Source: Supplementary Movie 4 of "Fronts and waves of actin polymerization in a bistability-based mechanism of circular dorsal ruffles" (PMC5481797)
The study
The authors combine live imaging of cultured mouse NIH 3T3 fibroblasts with a mathematical model of actin to study circular dorsal ruffles (CDRs), actin-based structures on the top membrane of the cell that are linked to macropinocytosis, the uptake of outside fluid in vesicles.

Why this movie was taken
It is an experimental example of a CDR on a real cell, to set beside a simulation. It is a single greyscale fluorescence panel of living cells. According to the methods, actin in live cells is labelled with transfected LifeAct-TagGFP2 (brighter means more filamentous actin), imaged with a 40x objective at 37 °C, with no PDGF growth factor added. The caption does not restate the marker, or say whether the cells are NIH 3T3 or the NIH 3T3 X2 line. The printed clock runs from 0.00 to 7.00 min over 141 frames, so about 3 s per frame. Scale bar 25 µm. Nothing in the frames labels the CDR.

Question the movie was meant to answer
How is actin arranged in and around the CDR, how does that arrangement change over time, and what becomes of the structure?

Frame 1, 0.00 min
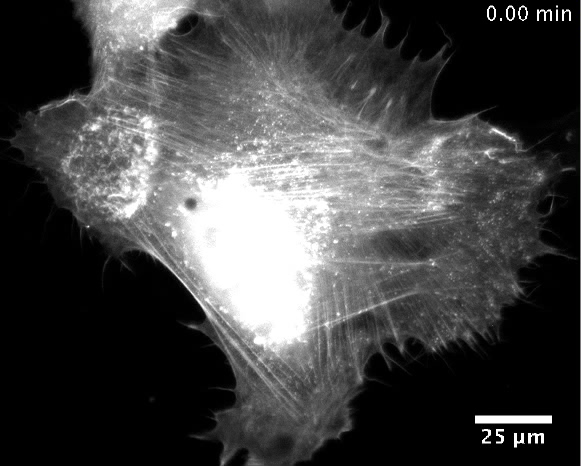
The system is a spread, living fibroblast whose filamentous actin is reported by LifeAct and held in several competing networks. Long parallel stress fibres, contractile bundles normally anchored at focal adhesions, span the cell and line its concave edges, while thin spikes, filopodia or retraction fibres, fringe the margin. The saturated centre is mostly the thick cell body, so its brightness can't be read as actin density.

The likely CDR sits in the lobe to the left of the cell body, as a rough ring about 30-35 µm across. In other work, CDRs are dorsal membrane ridges pushed up by branched, Arp2/3-nucleated actin downstream of Rac and WASP-family proteins; they travel as waves, and may close inward and yield macropinosomes. No PDGF was added, so this one probably arose spontaneously or from factors in the medium.

The ring is already formed at time zero, so its birth isn't recorded. Its actin is densest in patches on the side facing the cell body and thinner toward the periphery. A lacy actin mesh fills the interior, and a few stress fibres run into or across its upper border, perhaps beneath it. The movie will test whether this front expands, stalls, contracts or breaks up, and how the surrounding actin responds.

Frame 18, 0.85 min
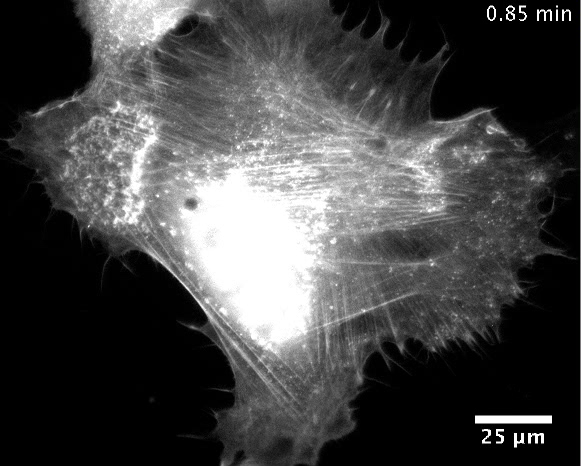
The CDR is concentrating its actin into one front rather than closing evenly. On the side facing the cell body, LifeAct patches merge into a nearly continuous ridge, most clearly after about 0.5 min, and the middle of that ridge bows inward by roughly 3-4 µm. The upper and lower borders creep outward by perhaps 1-2 µm, while the peripheral side stays a weak, broken edge, so the ring is changing shape with little net contraction.

Branched assembly is probably outpacing disassembly along this front, though a ridge folding upright would also look brighter. The interior mesh largely rearranges over 15-20 s, which fits rapid turnover, whereas the nearby stress-fibre cortex barely changes in that time. The stress fibres crossing the upper border hold their positions, favouring the earlier guess that they lie beneath the dorsal ruffle.

Across the cell, the bright ruffle at the opposite margin breaks up as small actin patches and an arc brighten just inward of it, so actin is remodelling there too; a link to the CDR isn't shown.

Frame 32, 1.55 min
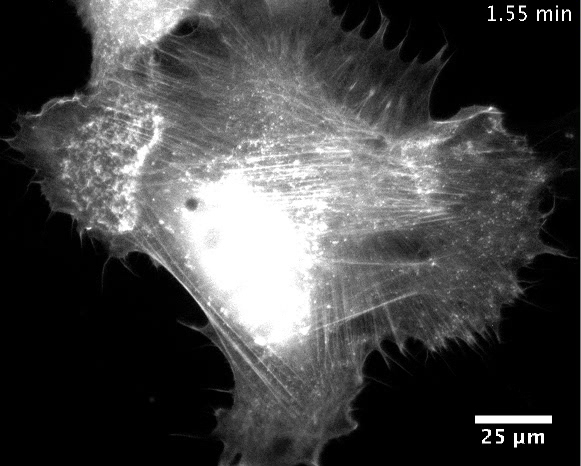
The CDR is still not closing: its ends move outward while the lower half of its ridge gives way inward. The ridge's upper end advances about 2 µm toward the cell body, its lower end shifts 2-3 µm toward the cell margin, and the peripheral border gains only about 1 µm. The upper half of the ridge stays thick and continuous and nearly in place, but from about 1.2 min the lower half thins into patches and its edge falls back a further 1-3 µm, leaving a bright knot at the lower tip. So assembly and disassembly probably differ from place to place along the border, and the strong front described earlier was only partly stable.

The mesh fills the interior with short, shifting strands. Near the upper border it is striped parallel to the stress fibres, so these bundles may shape the mesh even if they lie beneath it.

Nearby, the lobe's upper margin bulges out by 2-3 µm with a bright rim, probably lamellipodial growth. Across the cell, the actin patches and arc near the margin fade. Nearer the cell body, a broad speckled actin band lying across the stress-fibre ends has shifted 2-3 µm toward the cell body since 0 min, so it is probably a slow actin wave.

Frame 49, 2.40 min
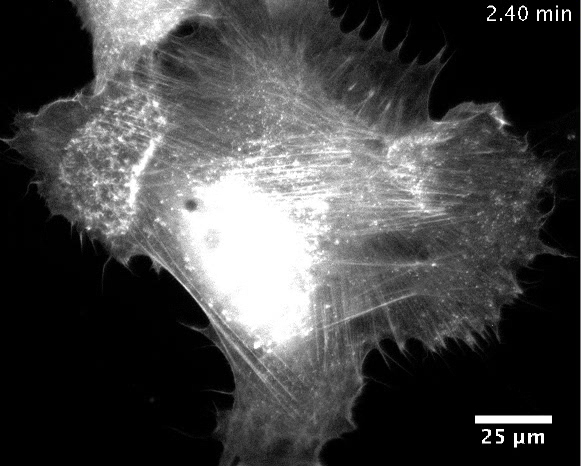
The CDR front has stopped retreating and begins to advance. The lower half of the ridge falls back until about 2.0 min, condensing again between about 1.85 and 2.0 min, and then edges outward; the upper-middle ridge has already moved 1-1.5 µm toward the cell body. Meanwhile its uppermost 5-6 µm thins to scattered spots and the bright knot at its lower tip fades. The result is a nearly straight bar of actin about 25 µm long. Net assembly has thus shifted along the front as the front turned outward; steeper local folding of the membrane could add to the brightness.

The peripheral border creeps outward by up to about 1 µm as a faint arc, and the interior mesh keeps rearranging. The CDR now looks like a sharp boundary between mesh and stress-fibre-rich cortex. That fits a slowly moving front, as in descriptions of CDRs as waves in an active medium [PMC4289068]. No closure or vesicle is visible.

Across the cell, the patches near the margin have almost gone. The separate speckled band nearer the cell body curves into a small arc and moves about another 3 µm toward the cell body. The margin beyond extends a thin sheet by about 2 µm and brightens at its corner, probably by lamellipodial growth and ruffling.

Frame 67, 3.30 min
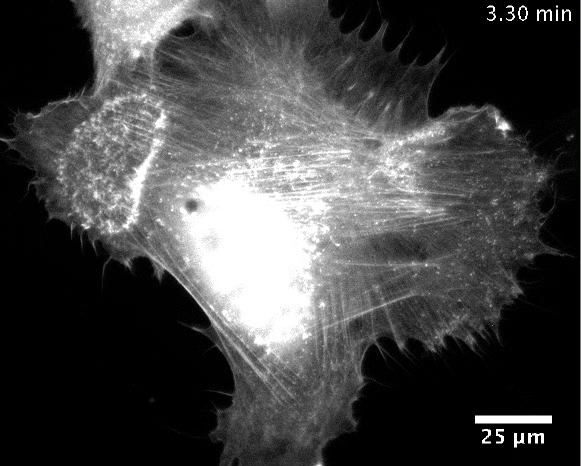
The CDR completes its border while its ridge advances. Actin refills the gap at the ridge's upper end from about 2.55 min, first as isolated patches, while the lower end lengthens around the bottom of the ring. The bar now runs about 35-40 µm, and thinner actin arcs link it around the top and bottom, so the earlier thinning was temporary. Along its middle, the ridge moves 1.3-2 µm toward the cell body in 0.9 min, and the peripheral edge sharpens and advances by about 1 µm. The ring is therefore expanding on both sides, probably because assembly at the border slightly outpaces disassembly.

The interior mesh becomes finer and less contrasted, but its average LifeAct signal hardly changes, so this is redistribution within the mesh rather than a transfer of actin to the border. A curled strand brightens inside near 2.85-3.0 min, then largely disperses. It could be a small secondary ruffle; no vesicle is resolved.

Across the cell, the actin arc extends an arm toward the upper margin while its lower part fades, and it keeps drifting toward the cell body at roughly 3 µm/min. The ruffle at the nearby corner flares to its brightest at about 3.2 min, so margin and dorsal band are active together.

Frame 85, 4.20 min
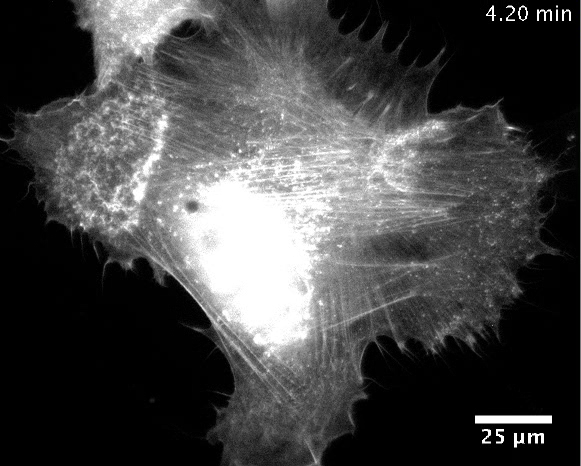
The CDR is losing the sharp border it had just completed, again without closing. The ridge breaks into beads from about 3.45-3.6 min, and by 4.2 min its lowest 5-8 µm has thinned while coarse strands brighten just inside that end. The arcs at the top and bottom blur, and speckled actin extends a few micrometres past the old upper border, among the stress fibres. The remaining front nevertheless moves another 1-2 µm toward the cell body. Fragmentation therefore doesn't stop the advance, and actin is probably disassembling locally and reassembling slightly farther out rather than contracting as a belt. The mesh keeps about the same overall signal, so nothing shows it gaining what the border loses. No vesicle is resolved.

Across the cell, the drifting speckled band forms an open, C-shaped arc whose apex shifts about 2 µm toward the cell body, with a small loop at its lower end. Its trailing side clears as its leading side advances, as a travelling actin wave would, so it resembles an incomplete dorsal ruffle. The ruffle at the nearby corner meanwhile shrinks to a thin streak, though the timing alone doesn't link the two.

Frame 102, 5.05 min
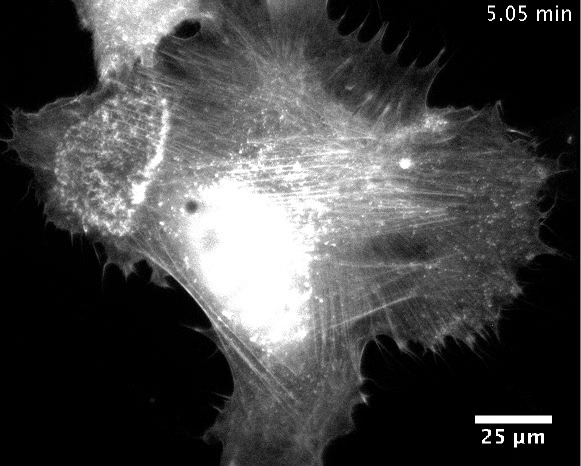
The CDR rebuilds its border while the smaller dorsal band across the cell fades. Actin refills the ridge from about 4.5 min, so by 5.05 min the beads have fused into a continuous line, its upper end extended by about 5 µm and a dense knot at its lower tip. The coarse strands near that end cluster, then disperse, and the peripheral arc sharpens as the mesh thins around a dim zone beside the ridge. The front gains up to about 1 µm more toward the cell body, so its advance is slowing. In other fibroblasts, CDRs slow as they grow and as they near the nucleus or cell edge [PMC4289068], which would fit this ridge's position.

Across the cell, the C-shaped band dims from about 4.6 min rather than closing. By 4.75 min a spot brightens on its concave side, where the band had already passed, growing in place to a compact actin focus 3-4 µm across, while only scattered patches of the upper arm remain. In other cells, closing ruffles can leave actin-coated macropinosomes, so this may be one. No lumen or fluid uptake is visible, and a crumpled ruffle or fresh local actin assembly would look similar.

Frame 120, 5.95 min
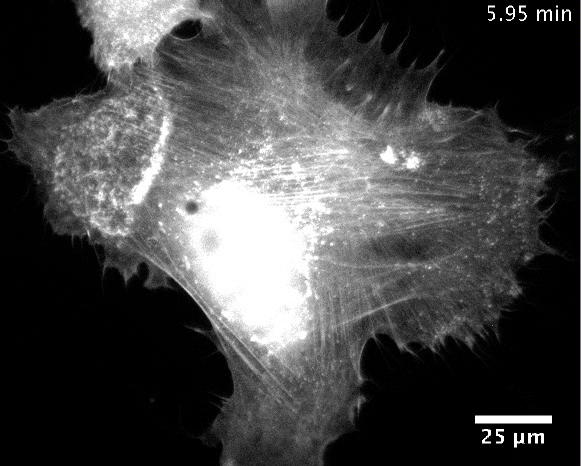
The small dorsal actin structure across the cell is opening outward, which weakens the macropinosome reading in the last note. The compact focus widens slowly until about 5.35 min. It then develops a dim centre, and by 5.65-5.8 min two bright lobes are joined below by a faint, beaded arc. By 5.95 min the lobes are about 8 µm apart, with only small spots between them, while the remnant of the old upper arm fades. The two fronts separate at roughly 5-7 µm/min each. In other NIH 3T3 cells, CDRs start from points, spread at about 7-8 µm/min when young, and often split soon after forming [PMC4289068]. This is therefore probably a nascent dorsal ruffle that is unevenly strong around its rim. A splitting actin cluster could look similar, and no enclosed vesicle is resolved.

The large CDR meanwhile stays open and still expands. Its ridge consolidates into a smooth, thick bar about 33 µm long, with the knot at the lower tip absorbed into it, and its upper and middle parts move up to 2 µm toward the cell body. The upper end thins to spots and the peripheral arc blurs. Just beyond the lower tip, mesh strands gather into a loop about 8-10 µm across, another local actin rearrangement behind the border.

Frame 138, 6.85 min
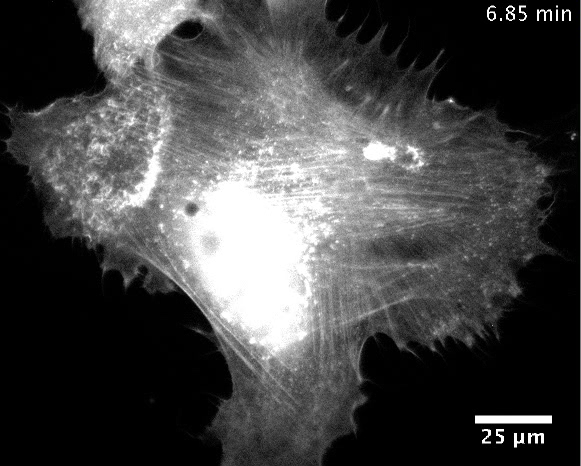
The small dorsal actin structure keeps opening, but its two fronts now behave differently. The lobe nearer the cell body enlarges to roughly 10 µm across, and its leading tip travels about 6 µm toward the cell body while its centre shifts about 4 µm. The other gains only about 1 µm outward, thins from about 6.25 min, dims at its centre and becomes a beaded ring 8-9 µm across, still joined to its neighbour by 6.85 min. This repeats the opening of the earlier focus, fitting actin that assembles outward and then disassembles behind its front, as in excitable actin systems. The ring could also surround a membrane cup, but no vesicle is resolved.

The large CDR holds its thick bar until about 6.4-6.55 min, then loses its upper half to lacy strands, and the border there falls back 1-2 µm while the lower half still gains about 1 µm. This is the first clear retreat of the upper-middle ridge since the early bowing. The actin loop beyond the lower tip fades, so the border now curves inward higher up, while the mesh clears around a dim central patch and spreads diffusely toward the periphery. This is local remodelling without closure; nothing yet shows the whole ring reversing.

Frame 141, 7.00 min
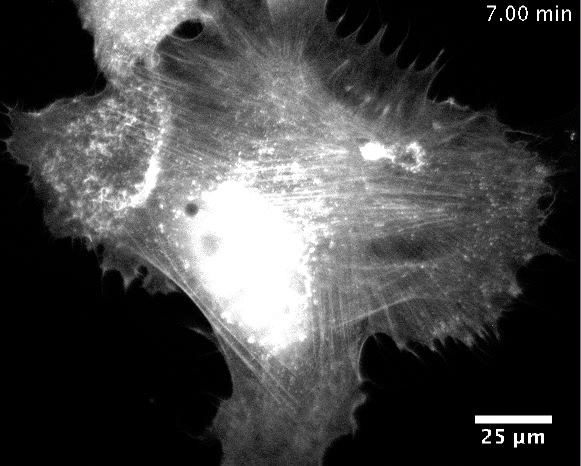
The small dorsal actin structure is still opening as the recording ends. Over these 9 s its ring hardly widens, at about 9 µm, but its rim fills in and brightens so that its LifeAct-poor centre stands out, while the neighbouring lobe's leading edge advances roughly 1 µm toward the cell body and the two stay joined by a thin bridge. Assembly at the rim with loss of actin behind it further supports an outward-moving front, though a membrane cup remains possible.

The large CDR changes little. Its lower ridge remains a thick bar, its upper half a thin, patchy line, and short strands keep rearranging in the mesh.

Over the whole 7 min, this CDR neither closes nor disappears. The middle of its ridge first falls back 3-5 µm, then advances 4-6 µm toward the cell body between about 1.7 and 5.95 min, before the upper half weakens. Its actin is repeatedly lost and rebuilt along this slowly moving border, which probably reflects locally shifting assembly and disassembly rather than contraction of a belt. The stress fibres around it mostly persist. No macropinosome is resolved, so the CDR's final fate lies beyond this movie.

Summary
The fibroblast divides its LifeAct-labelled actin between long-lived stress fibres and rapidly remodelled dorsal structures. The CDR is already a ring at 0 min and builds its strongest ridge facing the cell body. The middle of that ridge falls back 3-5 µm by about 1-2 min, then turns and advances 4-6 µm toward the cell body by 5.95 min, at roughly 1.2 µm/min and slowing slightly. Meanwhile it condenses by about 2.4 min, fragments by 4.2 min, fuses again into a thick bar by 5.05-5.95 min and loses its upper half, falling back 1-2 µm, from about 6.4 min. The whole ring grows from about 30 by 36 µm to 37 by 46 µm by 5.95 min. Assembly probably outpaces disassembly slightly at the border, while the interior mesh turns over within tens of seconds.

Across the cell, a speckled dorsal actin band drifts toward the cell body at about 3 µm/min from 0 to 4.2 min, curving into a C, and then fades. A compact focus appears at about 4.75 min on the side the band had left, divides into two separating lobes by 5.95 min, and one lobe becomes a ring by 7.00 min.

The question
The movie answers this partly. The arrangement is clear: a mesh-filled interior, an uneven border strongest toward the cell body, and stress fibres abutting or crossing the upper border (0, 1.55 and 5.95 min). The changes are also clear: the ridge is repeatedly lost and rebuilt while the ring slowly expands, after an early inward bow (0, 1.55, 4.20, 5.95 and 7.00 min). The fate is not shown. At 7.00 min the CDR is open, with a patchy upper ridge that has begun to fall back, and it has neither closed nor disappeared. Its birth is also missing. No frame resolves membrane height, a vesicle or fluid uptake, and LifeAct alone doesn't identify the nucleator or separate denser actin from folded membrane.

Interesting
First, a new dorsal structure ignites behind the fading band and opens at about 5-7 µm/min (4.75-7.00 min). Young CDRs in NIH 3T3 cells start from points and spread at about 7-8 µm/min [PMC4289068], so this is probably the birth of a second CDR in recovered, excitable cortex; a macropinocytic cup remains possible. I am fairly sure of the sequence and less sure of the cause. Imaging actin with a membrane marker and fluid dextran in three dimensions would separate these.

Second, the large CDR's front moves several times more slowly than the new one (1.70-5.95 min). CDRs elsewhere slow as they grow and near the nucleus or cell edge [PMC4289068]; here a limited supply of regulators or membrane, or the stress-fibre-rich cortex in its path, could be responsible. This is an inference from size and position. Confining cells on micropatterns, or reducing stress fibres with a ROCK inhibitor, would test it, though the inhibitor also alters contractility.

Third, the CDR's interior never becomes quiet: short strands a few micrometres apart last roughly 20-60 s and drift at a few µm/min, sometimes gathering into curls or loops (2.85-3.0 and 5.6-6.25 min). The region behind the front may therefore stay unstable to small actin waves. I have moderate confidence in the motion and low confidence in the mechanism. Imaging a Rac or PIP3 reporter with LifeAct, then inhibiting Arp2/3, would test it.

